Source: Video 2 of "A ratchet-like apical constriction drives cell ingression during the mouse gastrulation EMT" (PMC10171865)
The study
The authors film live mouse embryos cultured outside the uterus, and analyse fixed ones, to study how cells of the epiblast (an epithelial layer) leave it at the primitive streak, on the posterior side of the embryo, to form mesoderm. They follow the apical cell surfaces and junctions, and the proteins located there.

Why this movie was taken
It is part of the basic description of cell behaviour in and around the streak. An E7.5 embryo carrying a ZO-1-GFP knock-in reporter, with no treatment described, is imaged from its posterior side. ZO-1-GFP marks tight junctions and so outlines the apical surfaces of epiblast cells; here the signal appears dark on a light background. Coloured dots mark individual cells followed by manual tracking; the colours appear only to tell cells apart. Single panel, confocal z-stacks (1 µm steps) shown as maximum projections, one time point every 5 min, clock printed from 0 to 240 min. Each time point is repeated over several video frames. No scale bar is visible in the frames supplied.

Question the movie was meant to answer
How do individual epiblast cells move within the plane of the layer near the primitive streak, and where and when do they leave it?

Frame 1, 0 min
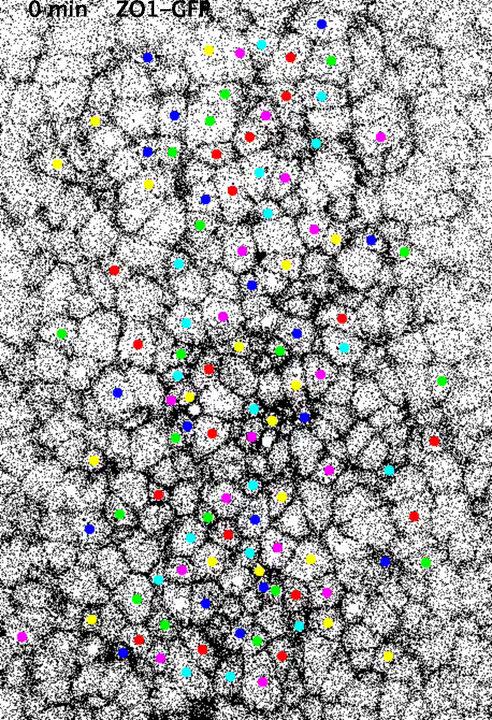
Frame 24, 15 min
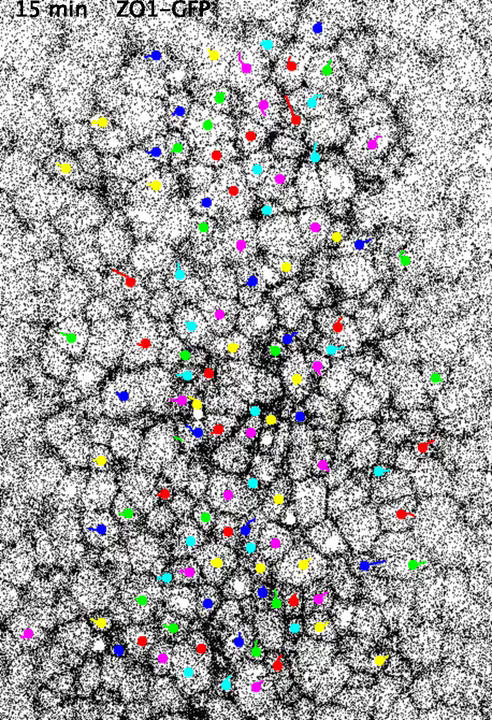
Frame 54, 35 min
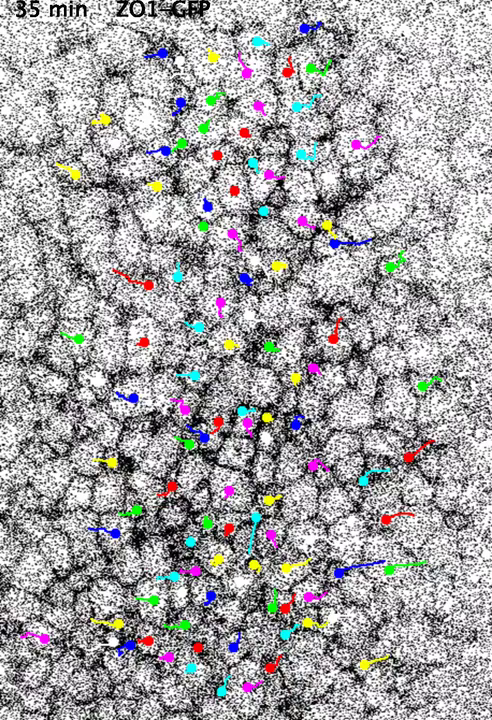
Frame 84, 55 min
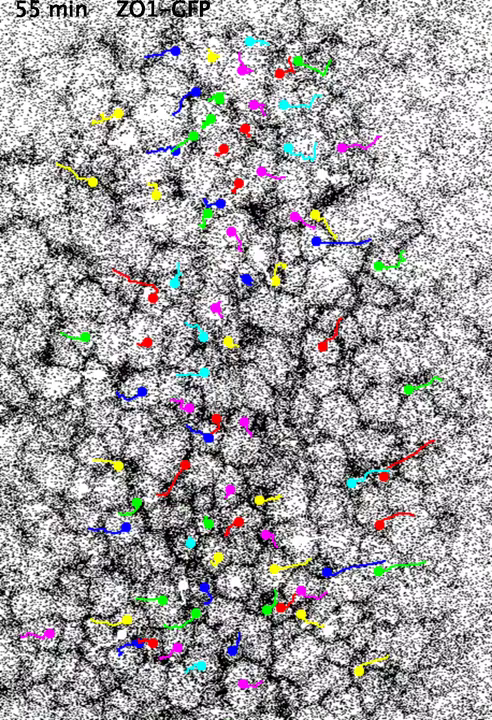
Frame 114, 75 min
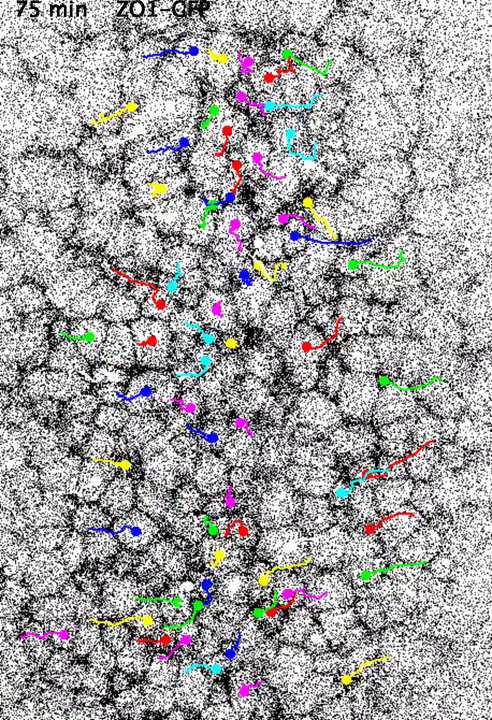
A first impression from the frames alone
Axial counterflow: flank cells on both sides move one way along the streak while midline cells between them move the other way. Seen in frames: over about the first 55-75 min, flank cells on both sides in the upper and middle field travel inward and also downward along the streak axis. Examples are the long inward track on one flank that later hooks, its neighbour that drops about half a cell width, and the hooked tracks on the opposite flank. Over the same interval several midline cells between them move steadily upward, and one later totals more than a cell width. Rigid drift cannot move both flanks one way and the middle the other. Established knowledge: chick epiblast shows paired counter-rotating (polonaise) flows around streak formation, whereas the mouse streak is usually described as forming without large flows. Inference: a local, weaker shear or paired vortex may exist at the established mouse streak. It could be driven by midline intercalation, or arise passively as tissue returns toward sites of apical loss. The notes describe upper cells against lower cells, not midline against flanks. Tilt or surface curvature in a projection could produce part of it.

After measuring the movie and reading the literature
Brief, weak up-down shear beside mouse streak
For roughly an hour or more in one mouse embryo, tissue in the middle of the upper primitive streak slid a few micrometres upward relative to both sides, but the truly opposite motion lasted only about 50 minutes, many single cells did not follow it, and no vortex was found.

The reader saw cells on both sides of the upper mouse streak drift downward while midline cells between them move up. I asked whether this is real tissue motion and whether it resembles the paired vortices of the chick. Two tests the claim needs could not be run: unwrapping the curved surface in 3D, and repeating it in another embryo. Videos 3, 4 and 7 are tight crops.

Cell by cell the claim is weak. Of the authors' tracks starting in the upper half, 14 of 28 flank cells go down by 55 min and 8 go up; 9 of 19 midline cells go up, 3 go down. On the left flank more go up than down. The average difference is about 0.9 px per 5 min (p about 0.03, uncorrected), strongest at y 230-360, not significant nearer the top, and lost when the midline is defined more widely.

Only ingressing cells were tracked, so I measured flow of the ZO-1 pattern with dots masked. At 0-50 min the upper field gives left +0.47, midline -0.34, right +0.57 px per 5 min (difference 0.86, 90% interval 0.73-1.45), and opposite motion in 4 of 6 rows. Injected shifts were recovered. The slip is about 2-3 µm, at most about half a cell.

Opposite motion is gone at 50-100 min (0 of 6 rows), though a relative slip remains in 5 of 6 and fades after 100 min. In the lower field the slip appears early in flow (5 of 6 rows, interval touching zero) but not in tracks, and later reverses. Since whole-field drift is unknown, only the relative slip is meaningful.

The vortex reading is not supported. No circulation was resolved. Proximal is up, so the midline moves toward the posterior end of the streak, whereas chick midline tissue moves anteriorly (established knowledge). A fixed tilt of a curved surface predicts a constant coefficient, which was not found, but changing tilt is untested. Pull toward ingression sites and axial extension both fail in the first window and have some support only at 50-100 min. Best reading: a small, transient deformation during convergence, cause untested.

The paper plots these tracks in Fig 1E and describes convergence and rearrangement, with little midline movement; it does not analyse axial shear. Fig 2 and its supplement 2 show none. The nearest opened paper notes that rare L- and U-turns were already seen in mouse. What is left as new is one measured episode in one embryo.

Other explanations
1. Projection of a tilted, curved epiblast (about 25% as main cause; it may contribute). For: inward motion on a cup changes z, which in a tilted maximum projection shifts both flanks the same axial way; the paper calls the epiblast cup-shaped; at 0-50 min the slip appears along most of the field (5 of 6 rows in each half), as a tilt would give. Against: a fixed tilt should give a constant coefficient, but it was -0.25, -0.13, -0.12, +0.06 (upper) and -0.13, +0.18, -0.10, +0.10 (lower) per 100 px, and the first value would need about 30-50 degrees of tilt (my arithmetic). Changing tilt, rotation or z growth is not tested.
2. Genuine paired counter-rotating flow (about 5%). For: the sign pattern in 4 of 6 upper rows. Against: no closed circulation resolved, 0 of 6 rows after 50 min, no replicate; sense appears opposite to chick polonaise.
3. Drift or noise alone (about 5%). Drift cannot make flank and midline differ, but it sets the sign of each, so 'opposite directions' depends on the frame of reference. Noise is unlikely because tracks and masked flow agree in the upper field, but the effect is the largest of the windows examined and p values are uncorrected.
4. Passive pull toward ingression sites: fails at 0-50, weak at 50-100, not significant at 100-165.

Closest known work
Nearest opened: PMC4299133 (opened), rabbit L- and U-turn and processional movements; it states that Williams et al. 2012 saw rare L- and U-turns in mouse. Left as new: only a measured, transient slip between flanks and midline at E7.5 in one embryo. Williams 2012 was not found in the search and not opened.
PMC10171865 (opened): source; same embryo, convergence and plotted tracks, no axial analysis.
PMC11087055 (opened): chick polonaise, bilateral counter-rotation before and during streak formation; differs in scale (about 0.9 mm between rotations) and stage. 
PMC7511600 (opened): review; two millimetre-scale counter-rotating flows converging on the posterior midline in chick. That the chick midline then moves anteriorly is established knowledge, not read here; in this movie the midline moves proximally, the posterior end of the streak.
PMC3704669 (opened): mouse light-sheet at E6.5; no epiblast counterflow in the passages read.
PMC12975908 (opened): searched for mouse and rabbit, no match.
PMC2868022: seen in search only.

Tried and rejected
Cell-by-cell counterflow: only 14 of 28 flank cells down and 9 of 19 midline cells up. Counterflow at y<230 in tracks: not significant, left flank mostly up. First flow map saturated its search range at the right edge; repeated with a wider range. Fixed tilt as sole cause: coefficient not constant. Sink model: fails at 0-50 and 100-165 min. Steady axial extension: fails at 0-50 min. White tracks could not be recovered. Videos 3, 4, 7 cannot test the pattern. My earlier view that the lower half lacks the effect holds for tracks only; flow shows it in 5 of 6 lower rows at 0-50 min, with an interval touching zero.

